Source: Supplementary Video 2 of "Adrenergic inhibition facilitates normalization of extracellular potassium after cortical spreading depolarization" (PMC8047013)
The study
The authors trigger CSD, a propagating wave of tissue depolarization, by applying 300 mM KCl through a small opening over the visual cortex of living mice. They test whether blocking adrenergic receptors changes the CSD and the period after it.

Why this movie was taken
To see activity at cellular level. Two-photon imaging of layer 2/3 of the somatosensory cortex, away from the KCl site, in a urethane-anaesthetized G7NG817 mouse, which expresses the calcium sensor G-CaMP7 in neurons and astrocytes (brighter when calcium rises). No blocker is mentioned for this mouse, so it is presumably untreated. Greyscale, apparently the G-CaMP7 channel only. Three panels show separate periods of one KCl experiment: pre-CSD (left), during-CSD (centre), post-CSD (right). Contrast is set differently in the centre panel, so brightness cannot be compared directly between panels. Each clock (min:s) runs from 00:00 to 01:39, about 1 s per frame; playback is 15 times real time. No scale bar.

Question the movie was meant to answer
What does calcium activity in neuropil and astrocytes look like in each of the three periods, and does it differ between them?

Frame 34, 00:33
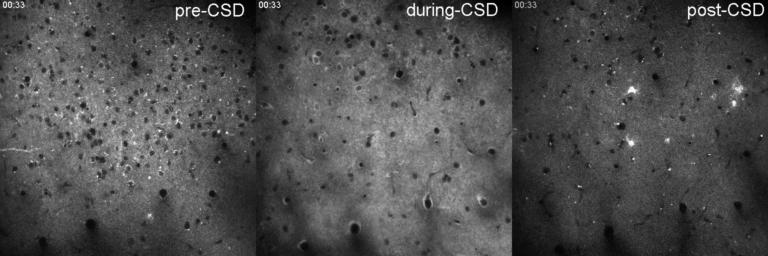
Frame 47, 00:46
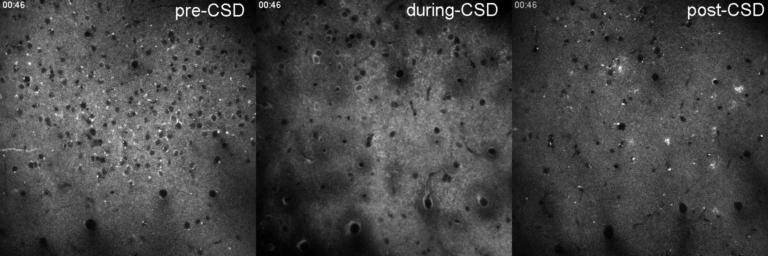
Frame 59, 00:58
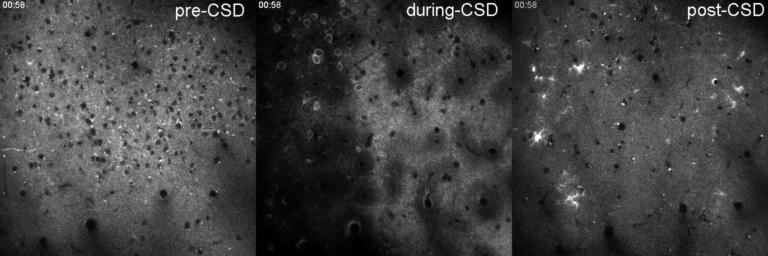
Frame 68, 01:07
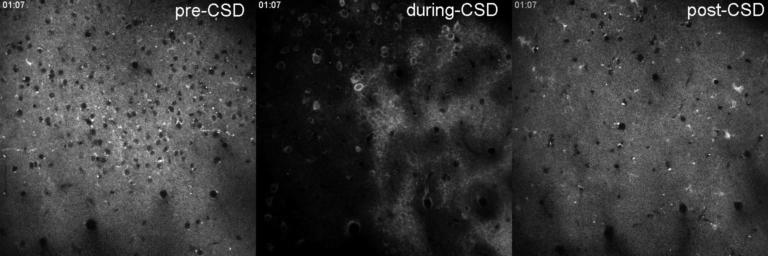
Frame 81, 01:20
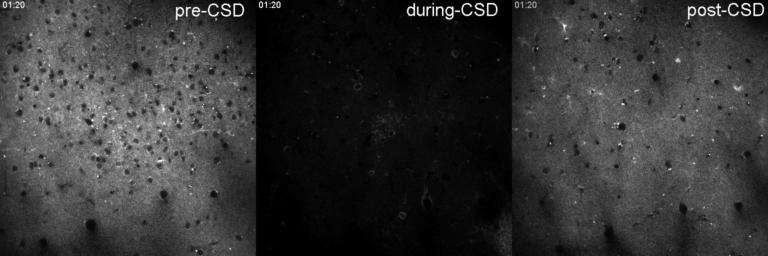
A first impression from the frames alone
Only some vessels gain an early-clearing halo; a neighbouring vessel and several thin profiles stay embedded in calcium-loaded neuropil. Seen: the round far-margin vessel and the round vessel nearer the entry margin gain wide dim halos. The teardrop vessel a short distance away keeps a bright rim in loaded tissue until about 01:03. The curved and rod-like dark profiles in the central band also gain no obvious halo, and the tissue beside the curved one is among the last to clear. The notes describe halos but not this contrast between vessels. Established: tissue oxygen is higher beside arterioles than venules, and ion pumping needs ATP. Inference: the halo may mark vessels still delivering oxygen, while vessels without one may be venules or poorly perfused segments. If so, calcium clearance would act as a functional map of oxygen supply, vessel by vessel. The entry-margin vessel, which the notes found did not narrow between 00:14 and 00:16, has the earliest clear halo. This raises the testable idea that a vessel that stays open predicts early local recovery.

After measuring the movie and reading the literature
The vessel said to lack a halo has one
In one movie of one mouse, brain tissue beside four of seven conspicuous vessels lost its calcium signal clearly earlier than tissue further away after a depolarization wave, and the teardrop-shaped vessel that was said to be the exception is one of those four.

What cannot be tested comes first: this movie holds no measure of oxygen, flow, vessel type or other depths, so any cause is inference. It is one wave in one mouse.

After spreading depolarization fills the field, calcium signal in the neuropil fades unevenly. The first reader saw dim halos open around some vessels and thought a teardrop-shaped neighbour and several thin profiles stayed in loaded tissue. I mapped when each pixel had fallen halfway to its late floor.

Halos are real around four of seven conspicuous vessels, tested singly against random points after removing the local gradient. The teardrop is one of the four. Tissue beside it clears about 13 frames early, p 0.027, and passes at all five clearance levels; a cruder first test was borderline, 0.052. Its time course nearly overlays that of its round neighbour, and all four quadrants clear early. Its halo is narrower, and a bright ring, probably astrocyte endfeet, lies inside it, which explains why it looked embedded. A fixed shadow does not explain it: the inside/outside ratio is 0.95 before the wave, 0.71 at frame 48 and 0.99 late.

Against a universal halo, one vessel is borderline (p 0.079), two at the lower left are shallow (p about 0.25) in a region that clears early anyway, and one round dark profile has none. My pooled five-vessel test omitted the two lower-left vessels and is optimistic. The thin profiles each sit at a small dip, but none of five is beyond chance, so 'no obvious halo' is fair for them. Tissue beside the curved profile is not among the last to clear.

The entry-side vessel did not stay open: its dark profile halved between frames 13 and 15, just as the inspected window began. Early constriction with endfoot swelling is known.

The inference rested on a vessel pair with and without a halo; both have one. That recovery spreads from vessels because supply is better there remains plausible and fits the Krogh picture used for spreading depolarization, but potassium or glutamate clearance at endfeet would look the same. Halo size does vary, and why is open.

The source paper does not describe halos in the text I read, though Fig 2A at 415 s shows similar dim islands; Figs 1, 3, 4 and S1 do not bear on it. The closest NADH studies could not be read, so novelty of the general pattern is unsettled. The other movie cannot test it.

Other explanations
1. Vessel-by-vessel oxygen map with halo-free venules (the reader's claim): the key halo-free example has a halo. About 5% as stated. A weaker form, in which vessel type sets halo size, is not excluded: halos do differ, and V3, V4, V6, V8 and thin profiles fall short of chance.
2. Perivascular clearance of potassium or glutamate by endfeet, or exchange along perivascular space: same geometry, cannot be separated; about 35%.
3. Optical shadow or changing blood absorption: static shadow excluded for V2 and V12 only; V1, V5 and V6 have standing shadows (pre-wave ratio 0.85, 0.78, 0.77), which normalisation removes. Dilation overhead could add some dimming; about 5% as main cause.
4. Display or focus artefact: one contrast setting for the panel, small drift; under 3%.
5. Out-of-plane vessels: could create halos without a lumen and hide those of thin profiles; likely contributes, untested.
6. Round dark profiles without halos are cell bodies or nuclei: plausible, untested.

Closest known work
Nearest opened: PMC11318408 (in part): spreading depolarization raises oxygen demand and can cause hypoxia; models oxygen in Krogh cylinders of 10-35 um around a vessel. Same concept; slices and model, no calcium. Left as new relative to it: an in vivo calcium image of early clearing beside vessels, in one field.
PMC6594042 (opened in part): penetrating arterioles in CSD, endfoot swelling with early constriction, Ca2+ wavefront imaged. Bears on the rim and narrowing; no perivascular clearance in passages read.
PMC6971292 (opened in part): constriction, dilation, constriction in CSD and stalled blood cells; no calcium clearance in passages read.
PMC7262908 (opened in part): same G-CaMP7 line and KCl CSD; keyword reading found no vessel-related clearance.
PMC9259543 (opened by keyword): cites Takano et al. 2007, 'Cortical spreading depression causes and coincides with tissue hypoxia'. Takano itself NOT opened; that it shows NADH hypoxia away from vessels is recalled, a lead only.
PMC3049466 (Kasischke 2011): not openable.

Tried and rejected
Automatic dark-blob list (41 objects): area and darkness do not predict halo contrast (rho 0.04 and 0.13, n.s.); the list mixes vessels with probable cell bodies. Pooled five-vessel test: kept as secondary, because it left out V3 and V4. Lumen tracking is confounded by the passing front at V1, V2 and V6; usable mainly at V5. Macro movie S1: vessel pixels clear about 3 frames earlier than others, but saturation and absorption make this unusable. Arteriole or venule: not classifiable without dye or surface trace.

